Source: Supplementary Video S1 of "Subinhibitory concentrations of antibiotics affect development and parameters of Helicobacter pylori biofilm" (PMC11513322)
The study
The authors grow clinical, multidrug-resistant strains of the stomach bacterium H. pylori with or without low doses of clarithromycin, metronidazole or levofloxacin, and examine their clustering, biofilm matrix and membrane fatty acids.

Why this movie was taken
It is the antibiotic-free control for a set of live recordings of strain 2CML. Dense bacteria (10^9 CFU/mL) sit in broth (BHI + 5% fetal calf serum) in a 12-well plate at 37°C in microaerophilic conditions. Green is CellTrace CFSE, a non-toxic dye that labels the bacteria; it does not report viability or matrix. Single panel, inverted fluorescence microscope, one picture per minute for 1 h. No scale bar or clock is visible in the frames supplied.

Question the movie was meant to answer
Without antibiotic, does the arrangement of the bacteria and the area of the field they cover change over one hour, and if so how and how fast?

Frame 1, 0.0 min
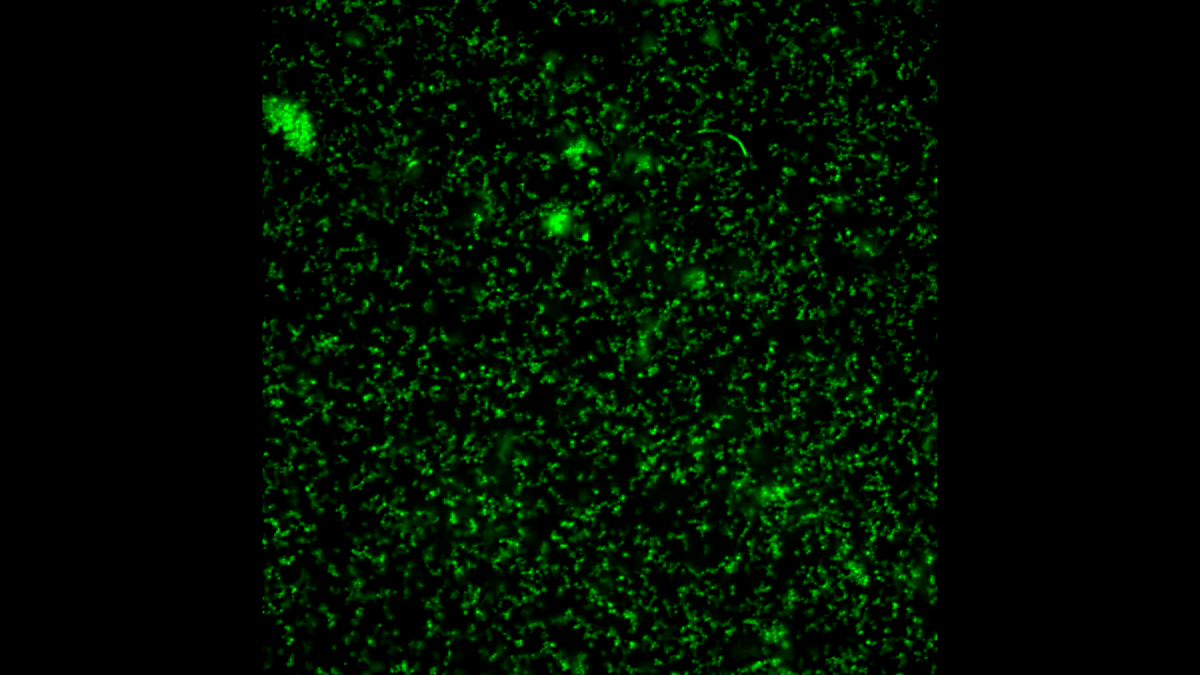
Helicobacter pylori is a helical, microaerophilic stomach bacterium that swims with sheathed polar flagella and, in other work, sticks to surfaces and to its neighbours through outer-membrane proteins, extracellular DNA and membrane vesicles, the beginnings of a biofilm. Here strain 2CML sits at very high density in rich broth, presumably without antibiotic. CFSE binds covalently to bacterial proteins, so its signal shows where labelled cells are, not whether they live or make matrix. Because H. pylori typically needs several hours to double, any large change in covered area within one hour would more likely come from settling, swimming, adhesion or clumping than from growth.

At the start, the population is mostly dispersed: single cells, pairs and short, branching strings form an open network across the well floor, with cell-free gaps between them. The strings suggest that some cells already touch or adhere, though crowding alone could produce many such contacts. A few compact aggregates are also present, the largest at one edge, so some clumping preceded the recording. Hazy clusters probably lie above the focal plane, as suspended or stacked bacteria. The single long, curved filament could be a fibre or an elongated cell. One frame cannot show whether these cells are motile or anchored.

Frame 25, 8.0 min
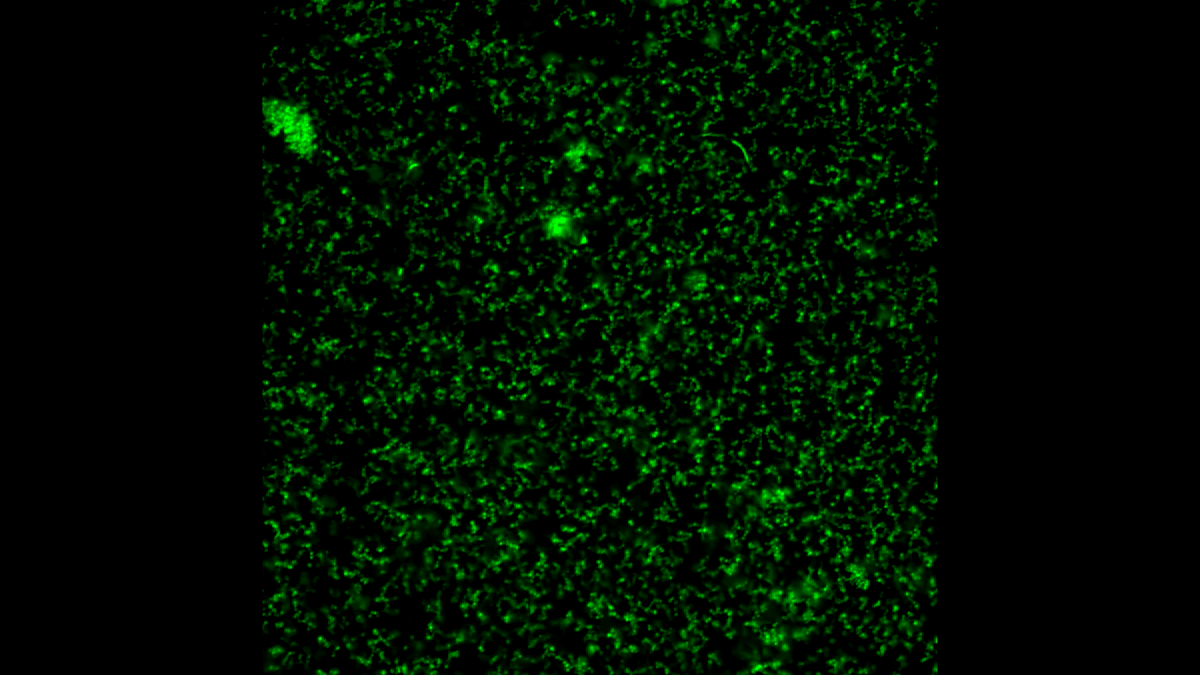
The clumps hold their places while the cells between them are still being reshuffled, and the layer gains little: labelled bacteria cover about 27% of the field at 0 min and 28% at 8 min. About 60% of the resolved cells still have a cell at the same spot after 8 min, where chance alone would give about 10%. The others have shifted, left the focal plane or gone, and new cells have settled, so the single cells are only partly anchored. Swimming, thermal jostling and landing cells could all contribute, and one picture per minute cannot separate them.

The clearest event is the arrival of a loose cluster near an existing clump. It is absent at the start, appears as a diffuse haze by 1 min, sharpens by 2 min and then stays. This fits a preformed aggregate sinking from the broth onto the layer, far too fast for growth, and its persistence suggests that it rests on or sticks to cells below. The older aggregates and many strings keep their relative positions, with only a small shared drift. The curved filament hardly moves, which favours a fibre or a non-motile cell.

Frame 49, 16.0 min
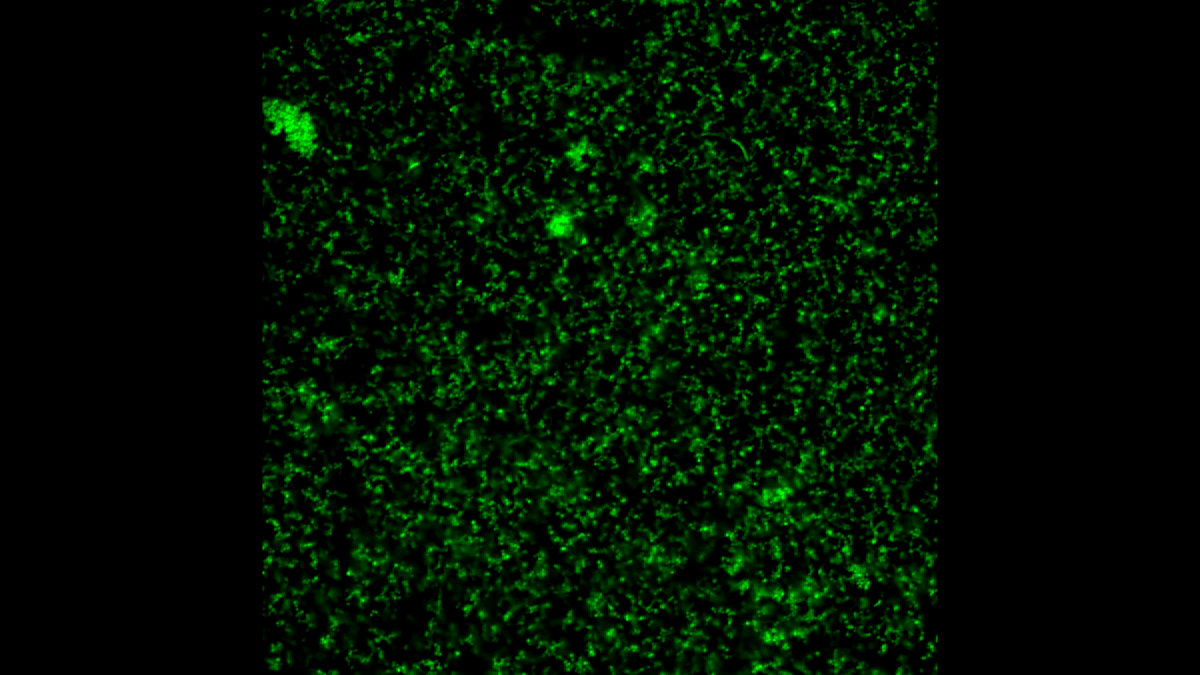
The layer keeps gaining bacteria from above, now as ready-made clusters as well as scattered cells, while those already on the floor largely stay put. A loose cluster appears beside the compact central clump between 10.7 and 12 min and is still there at 16 min. Hazier clusters join the layer near the same side as the large edge aggregate by 16 min. Arrival within a minute or so and then staying in place again fits sinking and lodging, not division or gradual recruitment of neighbours. Whether the clusters formed in the broth or before plating cannot be told.

Older aggregates neither grow clearly nor merge, so cells on the floor are not visibly being drawn into them. In the lower half of the field, strings look thicker and hazier, probably because cells are stacking above the first layer, though slight defocus would look similar. Cell-free gaps persist, including the one near the upper edge, so any gain in covered area is modest and patchy.

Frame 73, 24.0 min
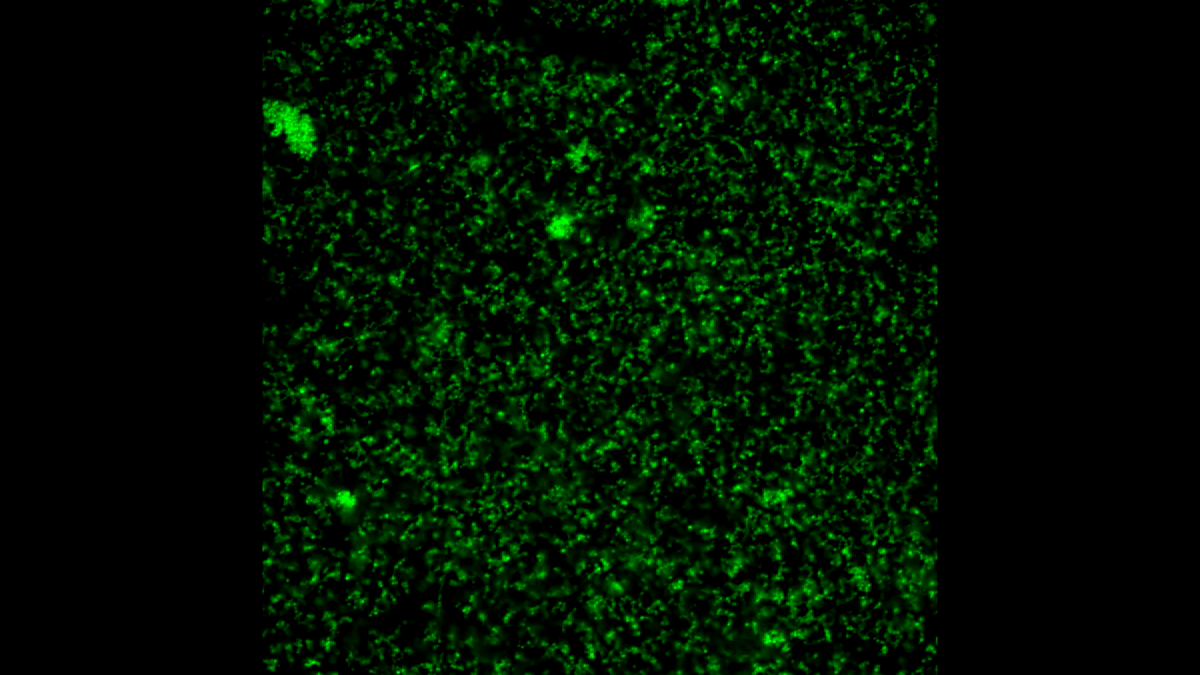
Aggregates are still sinking out of the broth, and this interval brings the most compact arrival so far. It is absent at 20 min, appears as a bright haze at 21 min, and by 22 min has sharpened into a dense clump. It shifts slightly and slows by 24 min while its neighbours hold still, as if it touches down, rolls a little and lodges. Its cells were therefore packed together before landing. Looser clusters land too: one at 17 min between the large edge aggregate and the upper clumps, and one between 19 and 20 min that then resolves into separate small cells. Aggregates thus differ in how tightly their cells cohere, perhaps through different amounts of adhesin contact or matrix, which CFSE cannot show.

These landings add little spread: cover is about 33% at 16 min and 34% at 24 min. The older clumps neither grow clearly nor recruit surrounding strings. The gap near the upper edge persists, and one below the large edge aggregate may even look emptier, hinting at local loss or displacement. The curved filament has dimmed steadily to about half its starting signal while staying thin, and the clumps keep theirs. General bleaching therefore does not explain the fading, and its identity stays open.

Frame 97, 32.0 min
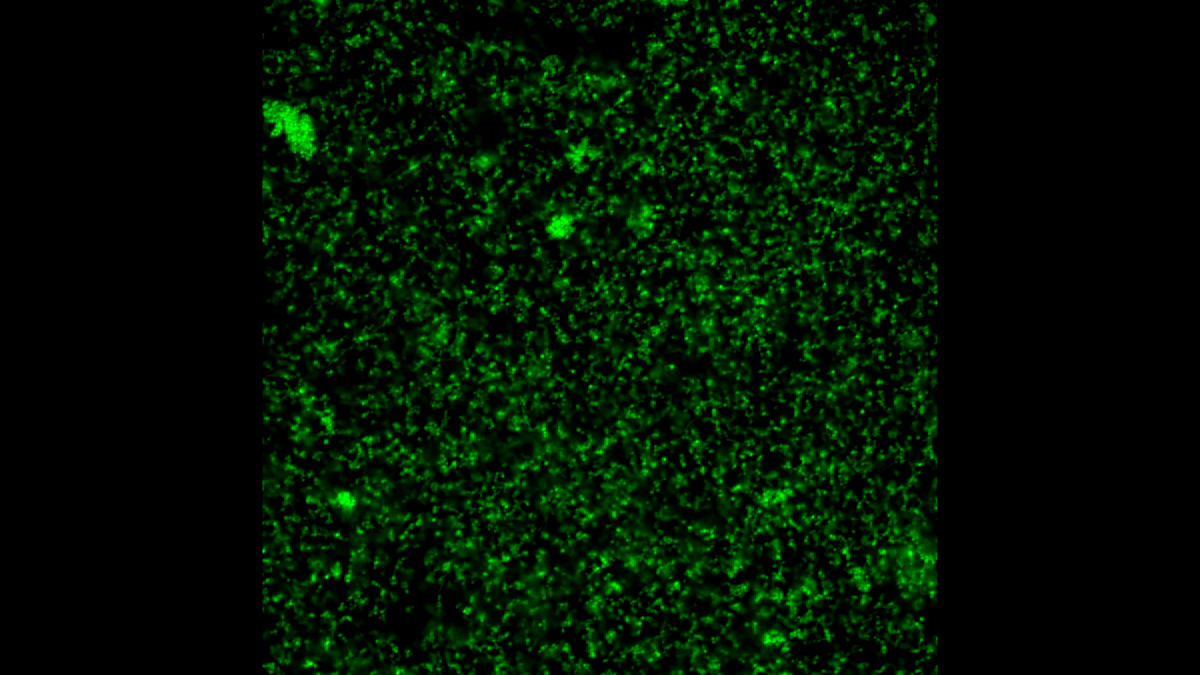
Aggregates of a looser kind are now reaching the layer. A broad, diffuse cluster joins it at the edge opposite the large aggregate: only thin haze is there at 24 min, it is plain by 25 min, thickens until about 27 min and then keeps its place. Unlike the compact clump of the last interval, it never sharpens fully, so its cells probably rest several deep on those below, loosely held together. It changes little after landing, so nothing suggests active recruitment. A smaller hazy cluster appears above it at 30 min and is still there at 32 min.

The compact clumps hold position without visible growth, including the recent arrival, which supports lodging or adhesion. Strings around them keep much of their arrangement. Scattered cells fill the gaps, and the one below the large edge aggregate looks less empty, so any loss there was temporary. Cover rises from about 34% to 39% of the field, across many places and not just under the clusters. Cells in focus increase less than the haze does, so part of this gain is probably cells lying above the first layer, with slight defocus a possible contributor.

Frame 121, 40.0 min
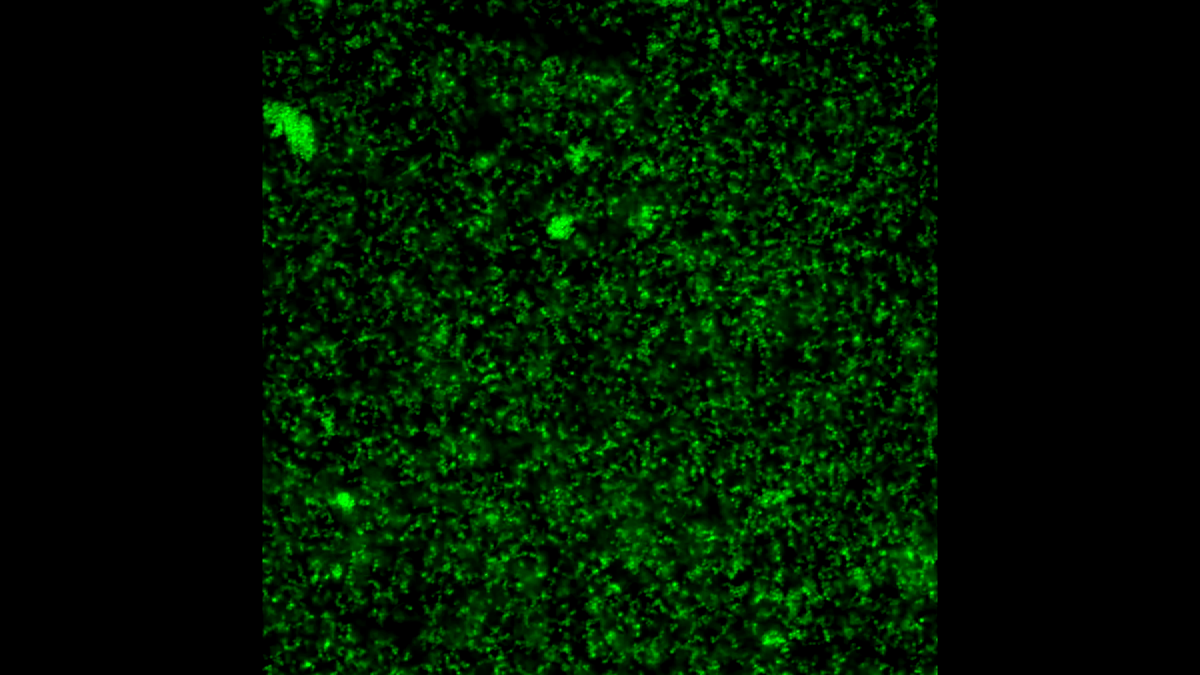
The layer thickens faster now than in any earlier interval: bacteria are piling onto occupied floor across most of the field, with no large compact arrival this time. Labelled cells show over about 39% of the field at 32 min and 48% at 40 min, roughly one percentage point per minute. Cells in sharp focus barely increase over the same minutes, so most of the gain is haze from cells above the first layer and less is new floor occupied. The large edge aggregate keeps its signal, so a change in exposure does not explain the rise; slight defocus could add to it.

In the lower middle of the field, a loose cluster builds from about 31 to 37 min and stays, with a broader haze beside it. That slow build-up suggests many cells or small groups sinking one after another. The small hazy cluster above the broad loose one is still present, so it probably lodged too. Under these arrivals, many strings keep their pattern and the compact clumps neither spread nor merge, which again fits anchored or crowded cells with little active gathering. The gap near the upper edge stays largely open, so cells are not swarming into it, and nothing here requires growth.

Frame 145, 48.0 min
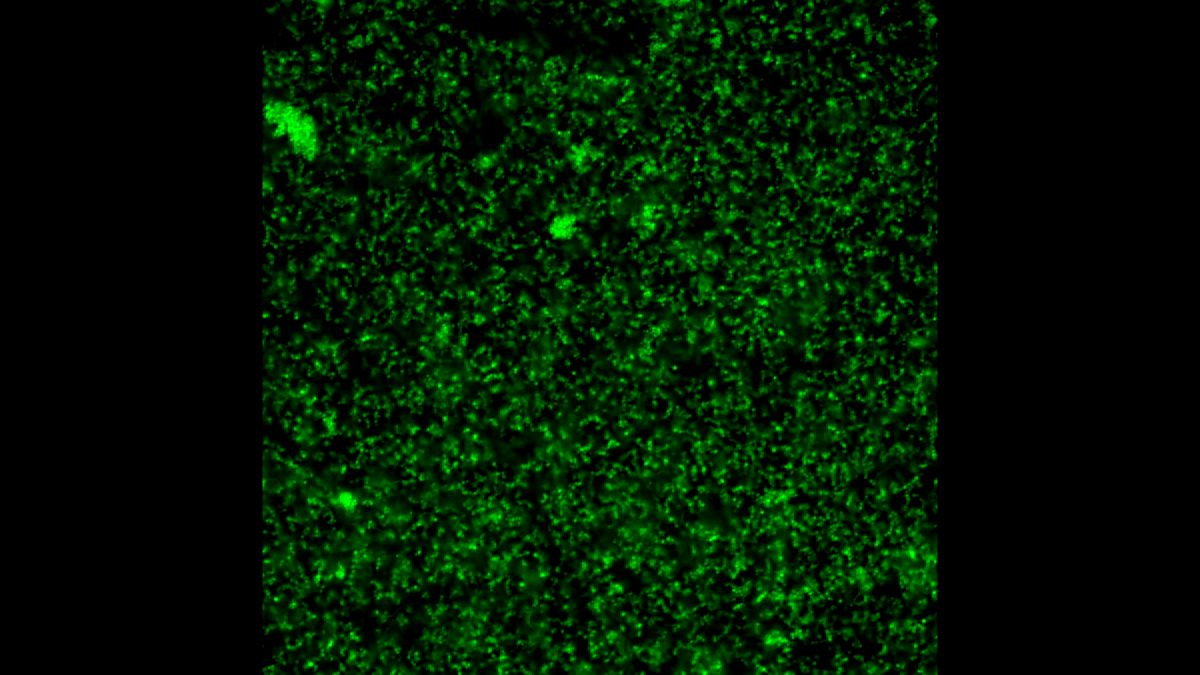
The bacterial layer is closer to settled: its framework holds while small, loose groups still add to it, more slowly than in the last interval. Cover rises only from about 48% to 51% of the field, and over eight minutes the fine pattern of cells changes less than it did earlier. In the lower half of the field, a soft patch of cells builds from about 39 to 43 min and persists, and a short column of cells beside an existing loose cluster, already thickened by 40 min, stays. By 48 min faint haze also lies below the large edge aggregate and near the lower edge, too recent to tell whether those cells lodge. Small groups sinking and stacking would explain this, though slight local rearrangement could contribute to the column.

The compact clumps shift together by a small amount and keep their outlines, so they share a drift and are not moving toward one another. The gap near the upper edge stays mostly open. After 48 min without antibiotic, the population shows no wholesale clumping or dispersal, but labelled cells show over nearly twice as much of the field as at the start. That fits cells that keep settling onto an anchored or crowded layer; CFSE cannot say whether matrix holds them.

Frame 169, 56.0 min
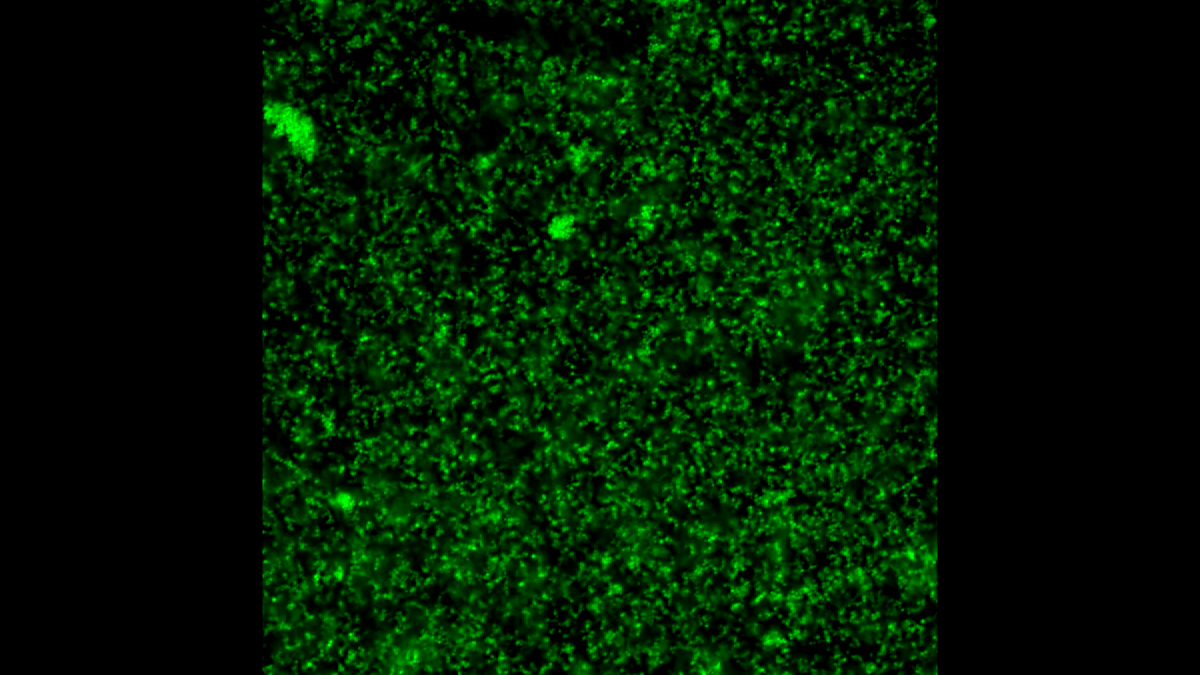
The layer is still receiving the occasional loose aggregate, but its framework is now nearly static. The clearest arrival is a broad, soft cluster at the lower edge: it is barely present at 49 min, plain at 50 min, and then keeps its place through 56 min. The fainter haze seen nearby at 48 min is less evident after this, so those cells may have drifted sideways before lodging, although two separate groups would look the same. The haze below the large edge aggregate persists, so it probably settled too.

Beside the small compact clump in the lower half, cells look hazier by 56 min, probably from further stacking, with slight defocus possible. Around it, recognisable strings and rings of cells keep their arrangement, and the compact clumps neither enlarge clearly nor merge. The gap near the upper edge is still the emptiest part of the field, though thin haze now reaches into it. Nearly an hour in, presumably without antibiotic, labelled cells show over about 58% of the field, up from 51% at 48 min. Cells in sharp focus hardly increase, so sinking and stacking explain the change better than growth, spreading or active gathering.

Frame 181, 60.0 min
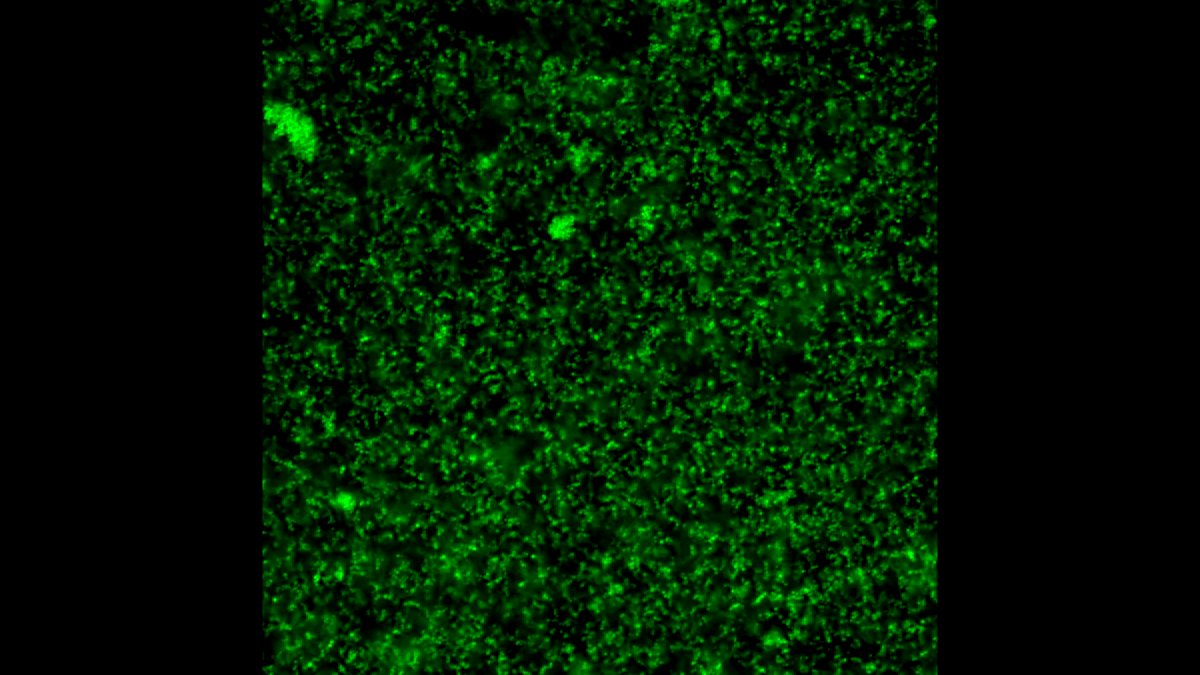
The layer is still catching loose aggregates at the end of the hour. One diffuse group arrives over a small cell-free gap in the lower half of the field: the gap is dark at 56 min, faintly hazy at 57 min, plainly filled by 58 min and still hazy at 60 min. An arrival this quick fits sinking from the broth. The group has not sharpened into single cells, so it probably hangs just above the floor or is loosely packed, and two minutes is too short to call it attached. A smaller group lands near a lower corner of the field at 57 min and also remains.

The haze beside the small compact clump dims slightly by 60 min, but the whole field does too, so this does not argue against stacking there. Elsewhere strings and clumps keep their places, and the gap near the upper edge is partly veiled but still open.

Over the hour, presumably without antibiotic, labelled cells go from about 27% to 57% of the field, with no general clumping or dispersal. Most of the added signal builds up across the whole field; the conspicuous clusters supply little of it. Adhesion or crowding probably holds the late framework; CFSE cannot show whether matrix contributes.

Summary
Strain 2CML, presumably without antibiotic, forms a floor layer that gains cells from the broth above. At 0 min it is an open network of single cells and short strings, with some aggregates already present. Labelled cells then fill in almost everywhere, and about nine tenths of the field is clearly fuller after an hour. Ready-made clusters also land within a minute or two: loose ones at 1–2, 11, 17, 20, 24–27, 50 and 57–58 min, and a compact one at 21–22 min that shifts before lodging. This speed fits sinking of preformed groups, not division. Six of the most conspicuous clusters hold only about 6% of the added signal, so single cells and small groups probably bring most of it. Clumps keep their places throughout. The network between them is reshuffled early and becomes steadily more fixed. There is no general clumping or dispersal. CFSE cannot show matrix or viability.

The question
Yes, for covered area. Labelled cells show over about 27% of the field at 0 min, 28% at 8, 33% at 16, 34% at 24, 39% at 32, 48% at 40, 51% at 48 and 57% at 60 min. The absolute values depend on the brightness cut-off, but the doubling does not. The mean rate is about 0.6 percentage points per minute, nearly flat from 16 to 24 min, fastest from 32 to 40 min at about 1.1, and slightly negative in the last two minutes. Much of this is thickening: area in sharp focus rises only by about a quarter, and haze accounts for the rest. The large edge aggregate keeps its signal, so exposure and general bleaching do not explain the rise; defocus may add to it. The overall arrangement, a patchy network with separate aggregates that do not merge, is retained. Cover also rises in the three companion recordings, from 7–10% to about 45–57%, so a rise alone does not mark the control. This field starts denser. One field cannot show whether the well behaves uniformly.

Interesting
First, the layer becomes more fixed as it fills. The fine pattern correlates at 0.72 across the first eight minutes and at 0.92 across the last eight. Yet by 60 min single cells match their 0 min positions no better than chance, while the large aggregate still keeps its internal pattern. Crowding, adhesion or matrix could lock later cells in; burial of early cells or a rising focal plane could hide the first layer. Confidence is high for the trend, low for the cause. Z-stacks, non-motile mutants and DNase would separate these.

Second, filling is uneven. The upper gap stays the emptiest large area, though its surroundings and edges fill from about 10% to 34%, and a few small patches become emptier. Local surface chemistry, flow or detachment might limit attachment. Bright-field imaging, tracer beads and repeated wells would help.

Third, clusters land already assembled, so aggregation probably occurs in suspension or before plating. Some early loose clusters look less distinct late on, mainly because their surroundings brighten; their own signal falls little, so dispersal is not shown. Confidence is fairly high for arrival, low for where they form. Imaging the broth above the floor and comparing vortexed with untreated inocula would test this.

